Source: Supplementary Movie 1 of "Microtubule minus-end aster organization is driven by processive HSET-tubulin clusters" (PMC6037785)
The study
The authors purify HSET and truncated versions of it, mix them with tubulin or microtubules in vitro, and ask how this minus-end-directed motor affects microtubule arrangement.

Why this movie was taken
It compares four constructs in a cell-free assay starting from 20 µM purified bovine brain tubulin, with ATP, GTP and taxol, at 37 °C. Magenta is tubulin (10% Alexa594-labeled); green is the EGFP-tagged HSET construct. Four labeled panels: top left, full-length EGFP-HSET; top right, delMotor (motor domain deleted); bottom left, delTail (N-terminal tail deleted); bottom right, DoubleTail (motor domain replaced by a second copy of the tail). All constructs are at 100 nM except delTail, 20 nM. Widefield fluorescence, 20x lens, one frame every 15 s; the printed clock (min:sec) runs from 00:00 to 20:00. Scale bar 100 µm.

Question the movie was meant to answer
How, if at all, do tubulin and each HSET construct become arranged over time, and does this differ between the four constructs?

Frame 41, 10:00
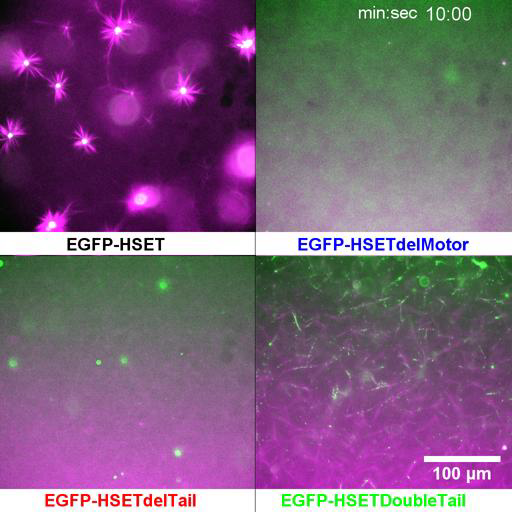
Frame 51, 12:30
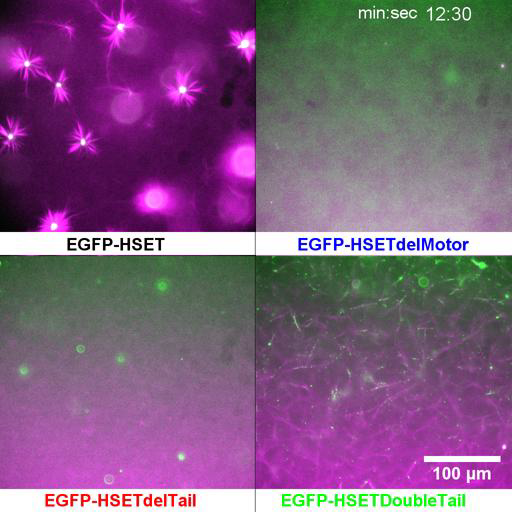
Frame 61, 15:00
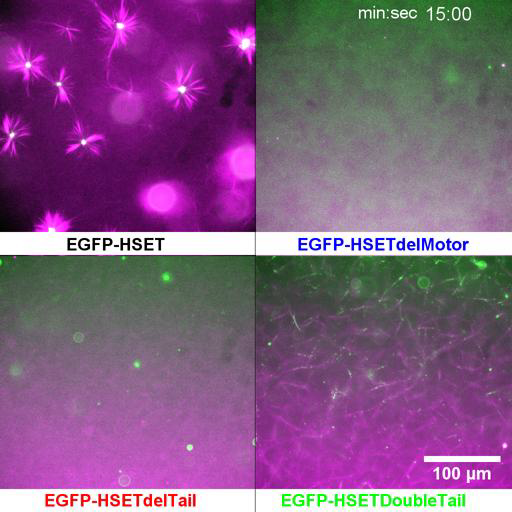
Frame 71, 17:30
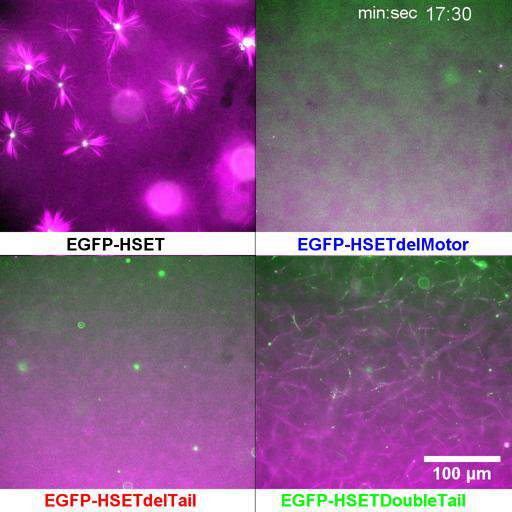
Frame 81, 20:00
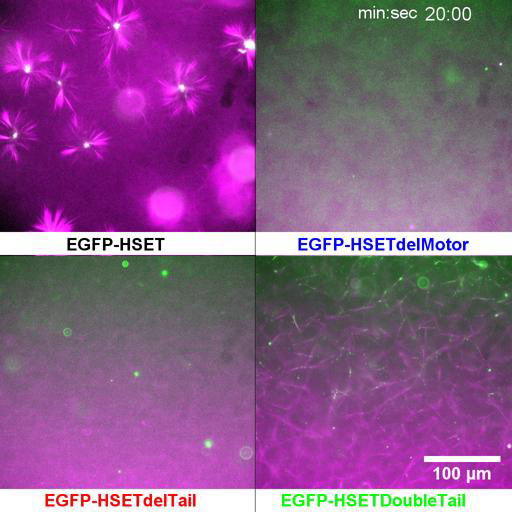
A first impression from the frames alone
Asters hollow out: arms lose tubulin beside the pole and gain it farther out after the poles have stalled. The arms change from dense stars into petals whose bases look thin or detached from the HSET-rich core, while their outer parts lengthen and brighten. Growth at distal ends would add outer polymer but would not remove polymer beside the pole. Removal needs outward sliding, loss of pole-proximal minus ends, or a change in tilt. Outward transport opposes the expected minus-end focusing by HSET, so some microtubules may be escaping the pole. HSET staying in the core while polymer leaves would mean that core and arms are only loosely coupled.

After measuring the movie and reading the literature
Motor-built microtubule stars thin out at their centres
In stars of microtubules gathered by the motor HSET, the microtubule signal beside the bright motor core faded over about 10-20 minutes in all nine stars measured in two movies, for reasons not yet known.

HSET is expected to gather microtubule minus ends and hold them. The first reader noticed that the arms of formed asters become petals with thin bases. The pixels bear this out in all six tracked asters of Movie 1: background-corrected tubulin beside the motor core falls between about 10 and 19 min, while signal at 17-25 px rises. The display clips and haze rises, so raw values matter: they fall in five of six asters and are flat in one. The motor core stays sharp, arguing against simple defocus. The timing is looser than described: the fall starts before frame 41 in several asters, and poles still drift a few micrometres.

Movie 6 gives the strongest support for the inner loss. There the label came as stabilized GMPCPP microtubules, with unlabelled tubulin added. At 20 µM tubulin, three of three measured asters lose 65-72% of label in the 4-8 px ring but 17-34% at 20-30 px, and the core turns from white to green. Uniform bleaching cannot do that. The outer gain does not repeat there. Quantum-dot asters without soluble tubulin keep a tubulin-rich core and ring, although their ring ratio also slips from 1.84 to 1.57; the 2 µM panel shows a transient dip in core label but no hollow ring. Asters under polymerization block look solid at 10 min, an early time point. These controls also differ in shape.

The cause is untested. Outward movement of arm features is measured in three of six Movie 1 asters, at modest correlation, and in none of three in Movie 6, where the inner band instead reads slightly inward early on. Only four of eleven readable arms show a detached inner edge. So neither outward sliding nor insertion of new polymer at the pole explains both movies. My preferred reading, loss of pole-proximal polymer while HSET remains, is an inference. Minus-end growth and three-dimensional rearrangement remain open, because there is one widefield plane and focus was adjusted by hand. A z-stack and a bleached bar would decide; neither exists here.

The paper says asters reach steady state by about 10 min and nothing found in it mentions this thinning. Fig. 1b shows petals at 15 min without comment; Fig. 4a's higher gain largely hides the clearing; its contrast trace at 20 µM declines without comment found. The nearest opened paper, PMC6198040, shows that motor speed relative to end growth sets whether HSET makes asters. Thinning of formed poles is what is left as new, with the 2010 XCTK2 aster paper unchecked.

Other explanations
1. Minus-end growth at the pole inserting new polymer (about 20%). For: Movie 6 hollows with unlabelled tubulin at 20 µM; pooled ring measures do not hollow at 2 µM or without soluble tubulin; asters under polymerization block look solid at 10 min (Supp. Fig. 4b,c). Against: in Movie 1 new tubulin carries the same label and should refill the base; in Movie 6 no outward translation (0 of 3).
2. Three-dimensional geometry: tilt, lift or loss of arms above/below the core (about 25%). For: one widefield plane, focus 'fine-tuned as necessary', many asters out of focus, fixed-plane total falls in A and in 3 of 3 Movie 6 asters. Against: core stays sharp; nine asters agree. Not excluded.
3. Photobleaching (about 5% as main cause). For: Movie 6 label within 30 px falls 30-43%, so some bleaching is likely; in Movie 1 unbleached tubulin could add at tips, making old bases dim. Against: in Movie 6 inner loss far exceeds outer loss. Mean tubulin does not fall in the other Movie 1 panels, but free exchange masks bleaching.
4. Display/compression (about 5% alone): clipping, haze, chroma bleed beside the green core. Against: raw values fall in 5 of 6 and the 7-11 px band falls in 6 of 6 after subtraction. B's flat raw value fits this rival.
5. Distal growth alone: rejected, since raw inner signal falls.

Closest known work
Nearest opened: PMC6198040 (Roostalu 2018, passages only). Same motor with dynamic microtubules; motor speed relative to end growth decides asters versus nematic networks, and fast minus-end growth opposes polar order. Left as new: thinning beside the pole of asters that have already formed; the passages read do not describe it.
PMC6037785 (source, opened): same asters; reports formation and steady state, not the thinning.
PMC10450741 (abstract only): KIF2A minus-end loss and flux-like treadmilling; that protein is absent here.
Hentrich and Surrey 2010 (XCTK2 asters, ref. 19 of the source): not in the open collection under the id I tried, so unchecked; it could contain the same appearance.

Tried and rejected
- First radial-correlation test was noisy, gave mostly zero or inward shifts in Movie 6, and its control was cut off; replaced by a check.
- Fixed-angle arm tracking fails where arms rotate (A 235°, F 290°, B 330°).
- Fourth 'aster' in Movie 6 is the printed label; discarded.
- Insertion at the pole as full account: predicted outward drift in Movie 6, not found.
- Control measures in a check are pooled over green-thresholded pixels, not per aster. Movie 8 ring/outer ratio itself declines (1.84>1.57) though staying above 1; in the 2 µM panel core label dips (209>121 by frame 101) then returns (216), while the ring ratio does not fall overall (1.33>1.64). The no-tubulin panel is uninformative (few core pixels, no asters).

